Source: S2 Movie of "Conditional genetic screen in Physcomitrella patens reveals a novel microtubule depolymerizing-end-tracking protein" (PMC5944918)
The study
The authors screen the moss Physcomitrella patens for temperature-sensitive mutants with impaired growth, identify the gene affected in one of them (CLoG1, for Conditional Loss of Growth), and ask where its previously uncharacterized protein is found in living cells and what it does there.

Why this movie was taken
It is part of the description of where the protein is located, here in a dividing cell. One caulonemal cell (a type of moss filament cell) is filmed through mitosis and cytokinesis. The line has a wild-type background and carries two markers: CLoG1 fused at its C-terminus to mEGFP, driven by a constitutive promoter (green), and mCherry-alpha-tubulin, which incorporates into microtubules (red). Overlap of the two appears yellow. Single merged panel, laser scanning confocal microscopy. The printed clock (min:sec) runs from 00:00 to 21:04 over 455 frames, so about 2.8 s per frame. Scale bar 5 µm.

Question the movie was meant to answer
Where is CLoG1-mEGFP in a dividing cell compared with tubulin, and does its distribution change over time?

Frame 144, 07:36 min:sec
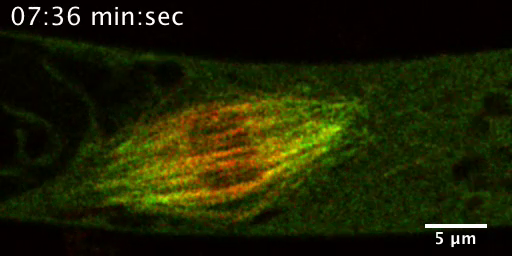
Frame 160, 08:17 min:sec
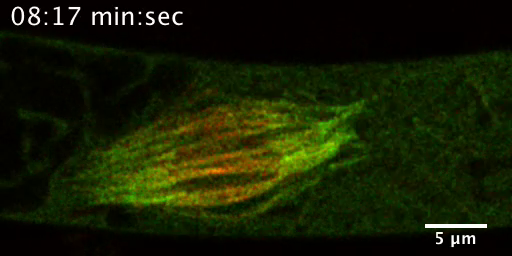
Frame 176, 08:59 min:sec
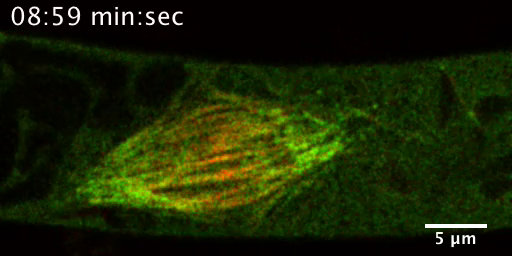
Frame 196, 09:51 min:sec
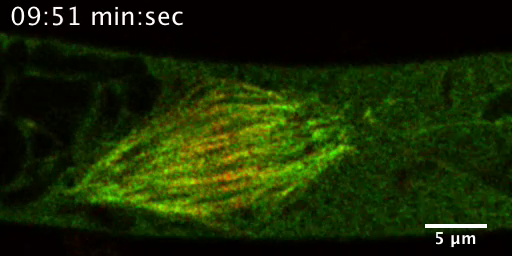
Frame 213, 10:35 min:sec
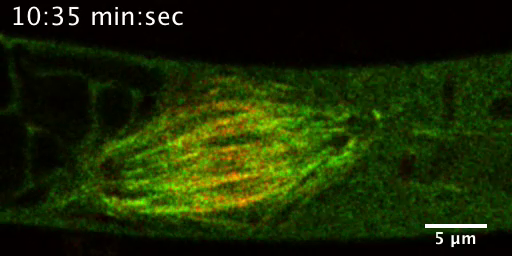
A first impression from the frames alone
CLoG1 is reduced at short tubulin-bright centres repeated in register on neighbouring interzonal bundles. Seen: from 08:17, and on several bundles by 08:41-09:51, a short stretch is brightest for tubulin and relatively weakest for CLoG1, with CLoG1 rising along both flanks. Established: plant midzones contain antiparallel plus-end overlaps crosslinked by MAP65. Inference: CLoG1 may be excluded from overlaps by crosslinkers, or prefer older, single-polarity or minus-end-side lattice. Reduction on individual bundles argues against simple exclusion by chromosomes, but doubled tubulin at overlaps could lower the ratio without any fall in CLoG1 amount.

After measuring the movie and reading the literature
Moss CLoG1 is sparse where spindle halves meet
In one dividing moss cell, the only one measured, microtubules carried roughly a quarter less of the protein CLoG1 per unit of tubulin in a thin line midway between the separating chromosomes, and the line could be followed, less regularly, into the structure that builds the new wall.

What is not tested comes first. One dividing cell was measured; there is no overlap or polarity marker and no soluble fluorescent control. Location and relative amount are seen; cause is not.

In anaphase, bundles bridge the two separating chromosome sets, and their middles should hold interdigitating plus ends. The first reader saw these middles as rich in tubulin and relatively poor in CLoG1. That pattern is real in this cell. Tubulin-bright beads line up across bundles, and the tubulin-to-CLoG1 ratio exceeds the flank mean on 85 of 88 traced ridges, which are repeated tracings of about ten bundles. A measure blind to uniform cytosol, with the midline placed from earlier frames, gives a centre value below both flanks in 4 of 4 windows, 0.70-0.75 of flank, almost unchanged when the published red sharpening is undone.

The word 'reduced' is only partly right. On these anaphase bundles CLoG1 contrast was not below the flanks in any of 4 windows; tubulin simply rose more, 1.69-fold against 1.25-fold. Green minima on individual ridges are not aligned. An area average does show less green at the midline, but includes gaps between bundles. The profile is a smooth V from pole to midline, so much of it may be the pole bias the authors describe. By the reader's own refutation rule, exclusion from anaphase overlaps is not supported.

The line outlasts the flagged frames. The relative minimum is present in 24 of 28 later windows, and absent in 2 of 8 at frames 264-330 and 2 of 6 at the end. From frame 264, CLoG1's own bundle contrast is below both flanks in 18 of 22 windows, and area-mean green is 0.73-0.80 of flank with red 0.92-1.09. Tubulin doubling alone does not account for this stage, although late tubulin contrast falls as well, and the growing cell plate could displace soluble CLoG1.

The reading I prefer, at about even odds, is poor binding or slow loading of CLoG1 on midzone lattice. Active exclusion by crosslinkers is less likely, since CLoG1 is reported in the apical overlap zone of growing cells.

The paper reports pole bias only; Fig 6 and S7 Fig were examined, and the late stripe is not obvious there by eye. The kind of pattern is known: moss TPX2-2, -4 and -5 spare the midzone, with low antiparallel affinity proposed. What remains new is a partial version for CLoG1. The deciding test is CLoG1 with MAP65 and tubulin, unprocessed, in several cells, with MAP65 depletion and a soluble control.

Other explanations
1. More tubulin at the centre with CLoG1 not keeping pace, no specific effect. FOR: CLoG1 contrast not reduced in 4 of 4 anaphase windows. AGAINST: in the phragmoplast green falls in 12 of 12 fits with red 0.92-1.09. Sufficient for the flagged anaphase frames; about 20% as the whole story.
2. Pole enrichment by depolymerising ends (the authors' reading), the midzone being just its far end. FOR: smooth anaphase V. AGAINST: the narrower phragmoplast dip. About 20%.
3. Active exclusion by MAP65 or other crosslinkers. FOR: position only. AGAINST: CLoG1 contrast is higher, not lower, at anaphase centres; the paper reports CLoG1 in the apical microtubule overlap zone, and S1 slopes there (mostly 0.4-0.56) are at most slightly below those further back (noisy, undecided). Under 10%.
4. Cell plate or chromosomes displacing soluble CLoG1. FOR: fits the mean green dip in the phragmoplast; green is clearly displaced at the metaphase plate. AGAINST: the slope measure ignores uniform cytosol, and falls before a cell plate. No soluble control, so it may contribute; about 10% as main cause of the late dip.
5. Image processing: red sharpened, green not, both rescaled. AGAINST: undoing it changes slope ratios by 0.03 or less in every window, although it lowers the ridge ratio excess to 1.16-1.30; almost no red saturation along the sampled strips. Under 5%.

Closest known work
NEAREST, opened: PMC9072379. Moss TPX2-2 and TPX2-4 decorate the spindle except the midzone; the empty zone expands in anaphase and the early phragmoplast midzone is unlabelled; the authors suggest low affinity for antiparallel microtubules. TPX2-5 also spares the midzone through cytokinesis. Same pattern and same proposed cause. Left as new: that a different protein, CLoG1, shows a partial (roughly quarter, per tubulin) midline reduction, in one cell.
PMC5944918 (source, opened): same cell, pole bias only.
PMC5371999 (opened): review, MAP65 needed for moss phragmoplast bipolarity.
PMC4171706 (opened): moss myosin VIII is enriched at the midzone, opposite pattern.
PMC12708537 (opened): SpinMi and CYR1/2 are enriched at the phragmoplast midzone, opposite; no CLoG1 passage returned.
PMC3875731 (moss MAP65): not in the open collection, not read.

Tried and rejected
Duplicate frames: none; one large frame change at 263, outside the flagged window. Red sharpening: does not explain the slope. Line-selection bias: held-out and opposite-sign lines. The unaligned late profiles in a check looked nearly flat because the tilted midline was smeared; aligned ones replaced them. A check fits at frames 140 and 152 missed or poorly fitted the midline and are not used. Centre-seeded ridges can wander onto neighbours away from the centre, so contrast to gaps there is approximate. The S1 tip comparison is inconclusive. The claim in my first draft of a line unbroken to the last frames was narrowed: 2 of 6 last windows do not show it.

